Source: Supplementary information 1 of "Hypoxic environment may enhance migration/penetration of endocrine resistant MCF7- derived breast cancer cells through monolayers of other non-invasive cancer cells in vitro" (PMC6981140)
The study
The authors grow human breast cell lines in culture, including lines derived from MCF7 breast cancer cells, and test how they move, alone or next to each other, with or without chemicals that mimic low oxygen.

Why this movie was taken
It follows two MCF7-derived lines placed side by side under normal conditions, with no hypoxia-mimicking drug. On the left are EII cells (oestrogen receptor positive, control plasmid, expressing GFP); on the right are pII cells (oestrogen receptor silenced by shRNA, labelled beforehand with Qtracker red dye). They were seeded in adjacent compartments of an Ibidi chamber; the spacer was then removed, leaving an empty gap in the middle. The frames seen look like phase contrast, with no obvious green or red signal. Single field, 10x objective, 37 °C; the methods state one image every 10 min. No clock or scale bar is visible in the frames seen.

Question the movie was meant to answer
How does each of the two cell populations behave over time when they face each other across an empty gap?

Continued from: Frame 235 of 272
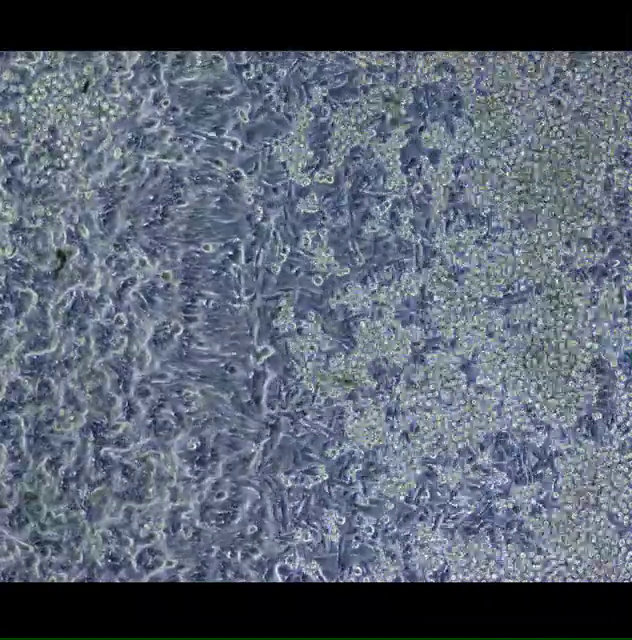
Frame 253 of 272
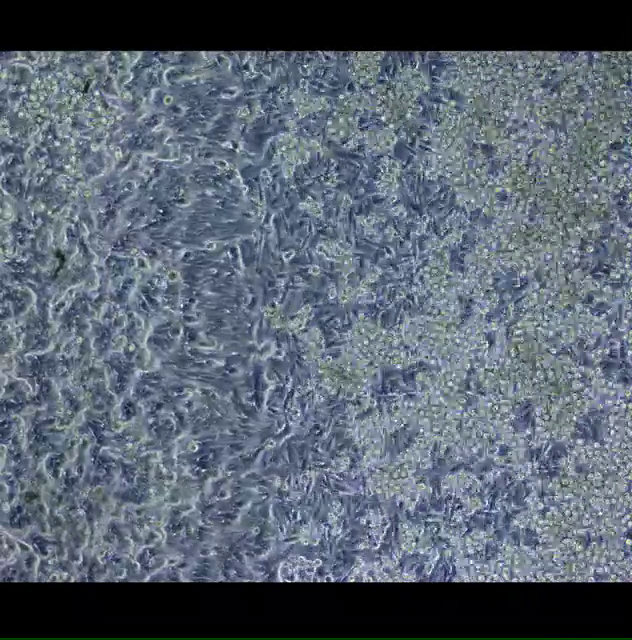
The pII cells keep redistributing inside the closed gap, with no net advance against the EII side. Over nominally 3 h, round cells encroach on the broad flattened tract deep in the mass and break it up, while smaller openings appear nearby, and another behind the lobe nearest the leader becomes clearer. Opening and covering thus continue together, fitting round cells that move over a spread layer. The band beside the border loses some of its small round clusters to exposed spindles; those cells may have flattened or joined larger piles. The lobe's retreat does not continue, and its dark clump shifts only slightly.

The EII sheet has slowed to about a quarter of its pre-closure pace, with elongated cells behind its edge still facing the border and the leader narrow but in place; the pII cells touching it still give way slightly. A round cell within the sheet stays put throughout, too long for normal mitosis, so weak attachment or damage is likelier. Far along the border, a compact, bright-rimmed cluster becomes distinct and persists; aggregation or blebbing dying cells could explain it.

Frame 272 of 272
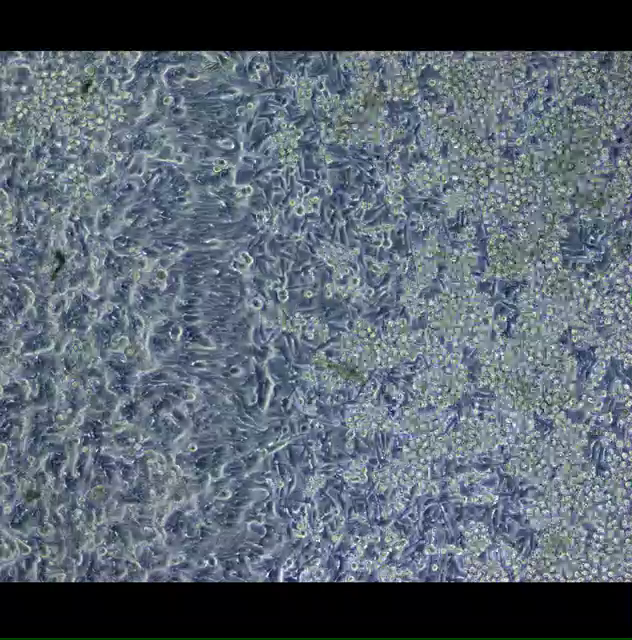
The pII cells keep reshuffling to the end, still without advancing into the EII side. Over nominally 3.2 h, a flattened tract reopens late deep in the mass, others shift, and spindles become more exposed in the broad tract near one end. The lobe nearest the leader holds, its dark clump changing shape more than position. The bright-rimmed cluster far along the border persists almost to the end; in the sharper final view it resolves into round cells among spindles, so it need not have dispersed, and I cannot tell whether its cells were dying.

The EII sheet has nearly stopped and keeps its narrow leader. Several large round cells now sit along the mid-border, where rounding for mitosis or weak attachment is possible; their line of origin is unknown, and the sharper view exaggerates their number.

Overall, the pII cells closed most of the gap as loose, individually motile cells that also divided there, while the EII cells crept as a cohesive, stretching sheet. The sheet did not stop on contact: the border moved toward the pII side by roughly a tenth of the gap after closure, so pII cells beside it were probably displaced a little. Limited mixing cannot be excluded without fluorescence.

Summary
Two MCF7-derived lines fill the same gap by different modes (nominal times, 10 min per frame). Loss of oestrogen receptor probably leaves pII cells weakly coupled, so each steers largely alone. By 5.7 h their front breaks into tongues; by 12.7 h it is a fringe of separate spindles, replenished from a crowded, rounded mass behind and, in part, by divisions within the fringe (for example frames 77–81, 89–93 and 124–127). Some cells reach the EII margin by about 19 h, and little bare substrate remains by 24.7–28 h. EII cells keep an epithelial sheet, whose junctions probably couple leaders to followers, and creep forward without breaking.

Contact does not stop the sheet. It keeps its earlier pace until about 28 h, slows to about half until 39 h, then nearly stops. About a third of its advance comes after the gap has closed, and the pII cells beside the border lose their forward movement and later drift slightly back. Deeper pII cells reshuffle until 45 h: round cells gather and disperse over spread ones, without net advance.

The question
The pII cells invade early and individually, covering about four-fifths of the gap by closure against under one-fifth for the EII cells. The EII cells advance slowly as a continuous sheet and raise their share to roughly a quarter by the end. Frames 1, 35, 94 and 149 show the invasion; 151 against 211 and 271 show the later border shift. Neither front visibly turns or stalls before contact, apart from one small cell ahead of the EII leader.

The movie answers partly: collective behaviour is clear, but mixing is not, because no fluorescence identifies cells. It also cannot assign cause. The lines began at different crowding, there is no single-line control, and division contributes by an unknown amount; in other work pII cells grow about 50% faster than MCF7 [PMC3119661].

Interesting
First, EII cells behind the border become elongated toward the pII side between about 23 and 28 h and stay so. The margin moved by about a quarter of the gap width while cells that same distance behind it hardly moved, so the sheet is stretched. Pulling by the edge explains this better than compression from behind. I am confident of the stretch, less of its cause. Traction-force microscopy, myosin inhibition and an EII-only gap would test it.

Second, a rod-like piece of debris, my "dark clump", acts as a passive tracer in the pII mass. It is carried toward the EII side until about frame 163, rests, then moves back between frames 183 and 205, much faster than the EII sheet advances. A push from the sheet is therefore unlikely; the pile may pull itself together or drift with the medium. Confidence is moderate; tracking added beads with labelled nuclei would help.

Third, rounded pII cells persist through 45 h beside and probably above spread ones. They may be a loosely adherent, viable reserve, or partly dying. Reversible rounding in alkaline medium is known for this line [PMC3788134], but here round and spread cells lie side by side in one dish, so local crowding fits better. Confidence in layering is moderate; confocal stacks, viability dye and lower seeding density would decide.

